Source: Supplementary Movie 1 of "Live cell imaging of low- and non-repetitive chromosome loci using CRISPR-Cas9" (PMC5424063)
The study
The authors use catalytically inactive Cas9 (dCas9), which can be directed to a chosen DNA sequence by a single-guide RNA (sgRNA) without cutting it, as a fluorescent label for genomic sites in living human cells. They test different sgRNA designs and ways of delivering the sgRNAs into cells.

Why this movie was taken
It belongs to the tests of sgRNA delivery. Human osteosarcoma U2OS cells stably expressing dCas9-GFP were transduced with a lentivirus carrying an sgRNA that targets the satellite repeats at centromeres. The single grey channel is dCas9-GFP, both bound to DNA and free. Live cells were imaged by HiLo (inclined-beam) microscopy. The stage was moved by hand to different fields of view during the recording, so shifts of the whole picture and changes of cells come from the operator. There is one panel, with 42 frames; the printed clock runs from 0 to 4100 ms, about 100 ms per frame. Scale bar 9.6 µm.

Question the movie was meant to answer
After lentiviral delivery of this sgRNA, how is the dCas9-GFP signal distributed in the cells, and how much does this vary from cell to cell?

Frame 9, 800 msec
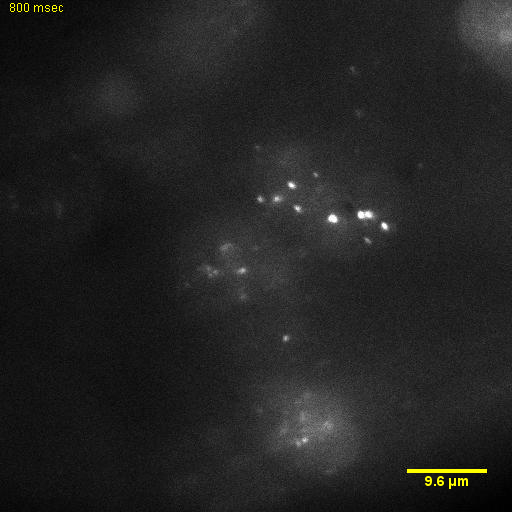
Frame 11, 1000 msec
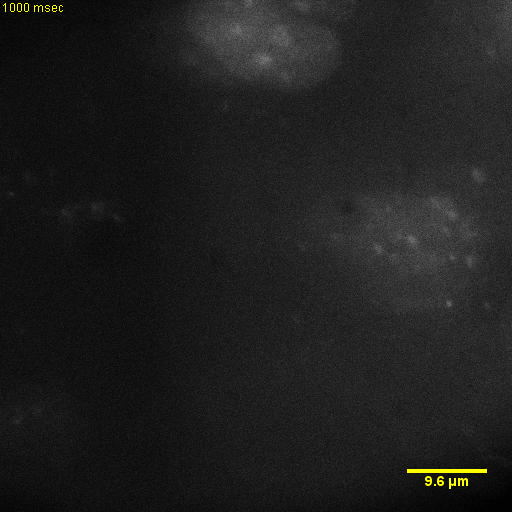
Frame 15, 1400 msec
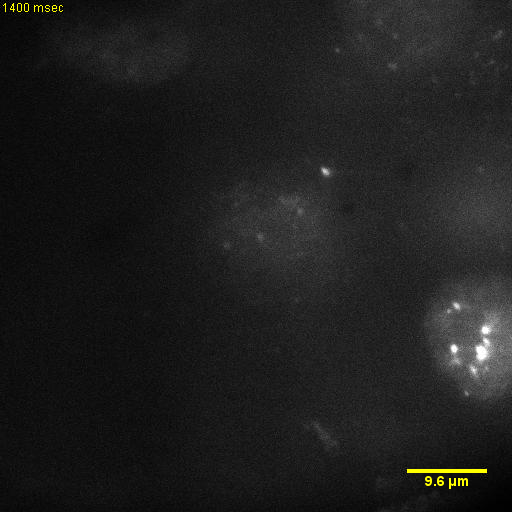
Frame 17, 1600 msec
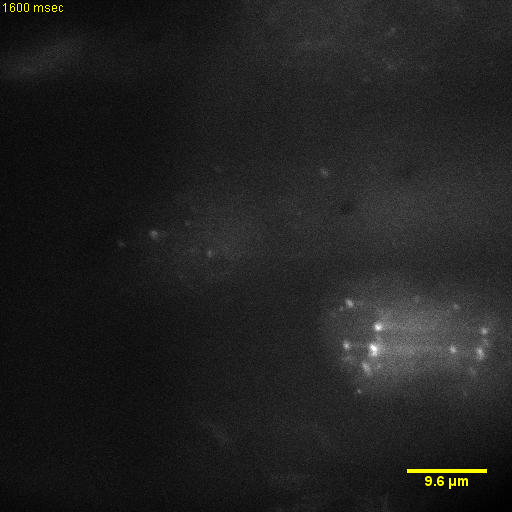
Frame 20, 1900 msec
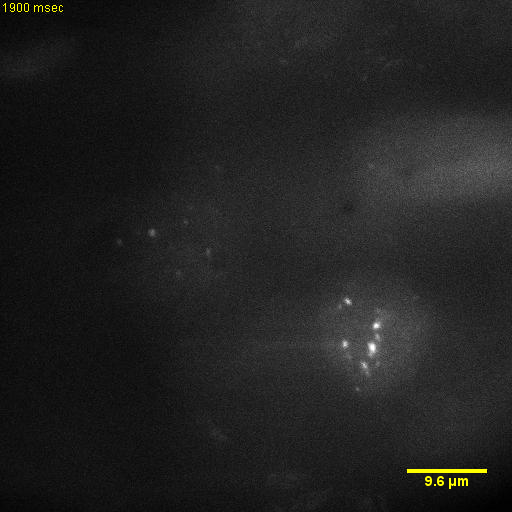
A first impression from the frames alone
Possible switch in nucleolar behaviour: bright rounded bodies where satellite labelling is poor, a darker interior where it is heavy. Seen: the oval nucleus has three or more broad, bright rounded bodies in strong haze and no clearly sharp satellite foci. The heavily loaded nucleus has saturated foci flanking a region darker than its own haze. Known: dCas9-GFP can collect nonspecifically in nucleoli. Inference: guide-free dCas9 may favour nucleoli, and guide loading may move it to satellite DNA and nucleoplasm. The nucleolus-to-nucleoplasm ratio would then report unloaded dCas9 in each cell. It is only two nuclei at unknown depths, and the bodies could be blurred arrays.

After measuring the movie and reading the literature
Unguided dCas9 label collects in likely nucleoli
One nucleus that lacks sharp DNA spots shows broad bright bodies that look like nucleoli holding unguided dCas9-GFP, but the claimed dark nucleolus in the strongly labelled nucleus disappears when it is measured.

What cannot be tested here comes first: there is no nucleolar marker, guide reporter, z-stack or guide titration. The identity of the bodies and the role of guide loading are therefore inferences.

The reader compared two nuclei. One half of the observation holds. The oval nucleus has three main broad bodies, 1.1-3.3 um wide and unsaturated, in frames 12-14, while foci next to it measure 0.5-0.95 um. It has no sharp focus. Its bodies resemble those in the authors' guide-free cells (Supplementary Fig. 2b; 4a), so nucleoli are the best reading.

The other half fails. The 'dark interior' of the heavily labelled nucleus reads 94 grey levels, against 81-84 at three rims and 124 on the right, and the profile shows no dip. It is a haze gradient beside saturated foci. No darkened nucleolus was found (0 of 1).

Movie 2 permits a larger test, because MUC4 labelling leaves few spots to hide nucleoli. Of 36 hand-outlined nuclei, body contrast exceeded 0.2 in 2 of 16 with spots and 16 of 20 without. Unequal haze does not explain it (matched p=0.002). Edge sharpness, a proxy for depth, was equal between groups, and both the sharp and soft halves showed the difference. 

Several results weaken it. The first body metric found no relation and was replaced. Automatic spot thresholds gave p from 0.0015 to 0.098. Thirteen of 16 spot-bearing nuclei come from one stretch of fields, and the early fields alone gave p=0.31; yet in mixed fields 5 of 6 spot-bearing nuclei scored below all their spot-free neighbours. Nucleolar darkness did not increase. Lower enrichment is thus plausible for these nuclei; exclusion is not supported.

It is not either/or: telomere-guided nuclei in Supplementary Fig. 2b show spots and bodies together, as do Movie 2 nucleus 7 and probably a nucleus in Movie 1 frame 30. Other movies do not decide: Movie 4 shows MCP-mCherry, Movies 8 and 9 decode to the same single nucleus, and Movie 5 is uninformative.

The source shows the bodies without discussing them; Fig. 6 and Supplementary Fig. 7 have their background removed. The biology is in print: guide-free dCas9-GFP tends to be nucleolar, and this is a recognised nuisance. A coat protein also moves from nucleoli to satellite DNA with guide. What may remain is a per-cell ratio as a loading gauge, which needs a marker, z-stacks and measured guide dose.

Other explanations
1. Defocused satellite arrays make the oval's bodies (about 10%). For: unknown depth, no z-stack. Against: neighbour in focus in the same frame, and like bodies without guide. 
2. Depth explains Movie 2 (about 15%). For: no z-stack, edge sharpness is only a proxy. Against: it does not differ between groups and both halves show the effect. 
3. Regional or temporal confounding in Movie 2 (about 20%): spot-bearing nuclei come mostly from fields 41-126 (13/16), so clone, culture patch or focus of that stretch could lower body contrast; the early fields alone are not significant (p=0.31). Against: 5 of 6 spot-bearing nuclei in mixed fields score below their spot-free field-mates. 
4. Scoring bias: classes were judged by eye; automatic cut-offs range from p=0.0015 to 0.098. 
5. Dark gap is nucleolar exclusion (about 10%). Against: brighter than three of four references. 
6. Strict either/or switch: contradicted by telomere-guided nuclei with spots and bodies (Supplementary Fig. 2b), Movie 2 nucleus 7 and the right nucleus of Movie 1 frame 30.

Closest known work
Nearest opened: PMC13127363 (passages): dCas9-GFP without sgRNA tends to localise to the nucleolus, citing Chen 2013 and 2016. Same idea; a review, no per-cell relation in the passage read. 
PMC10831063 (passages): dCas9-GFP accumulates nonspecifically in nucleoli; treated as background. 
PMC12805899 (passages): review, nucleolar accumulation as background, worsened by overexpression. 
PMC4894952 (passages): PCP-mCherry nucleolar without sgRNA, recruited to satellite DNA with it; residual nucleolar signal scored. Coat protein, not dCas9. 
PMC4882555 (passages): PCP-tagRFP nucleolar enrichment without sgRNA. 
PMC5863892 and PMC8190065 (searched for 'nucleol', no match). 
PMC3918502, recalled as Chen 2013, could not be opened. 
Left as possibly new: only the per-cell inverse relation in one transduced population; since Chen 2013/2016 were not read, even that may be in print.

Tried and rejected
Watershed segmentation of Movie 2 cut nuclei along illumination bands; replaced by hand-drawn ellipses. First body metric followed gradients and noise in dim nuclei and gave no relation to spot score (rho -0.17, p=0.33); replaced by a band-pass metric after seeing the gallery, so the Movie 2 test is exploratory. Haze does not predict body contrast (rho 0.11, p=0.53), although spot-free nuclei had more haze (65 against 44, p=0.033). Edge sharpness does not predict it (rho 0.18, p=0.29). In Movie 1 the metric is contaminated by dense foci (heavy nucleus 0.70-0.80, frame 1 nucleus 0.65), so no Movie 1 comparison was made. Nuclei were not tracked to exclude repeats between fields.

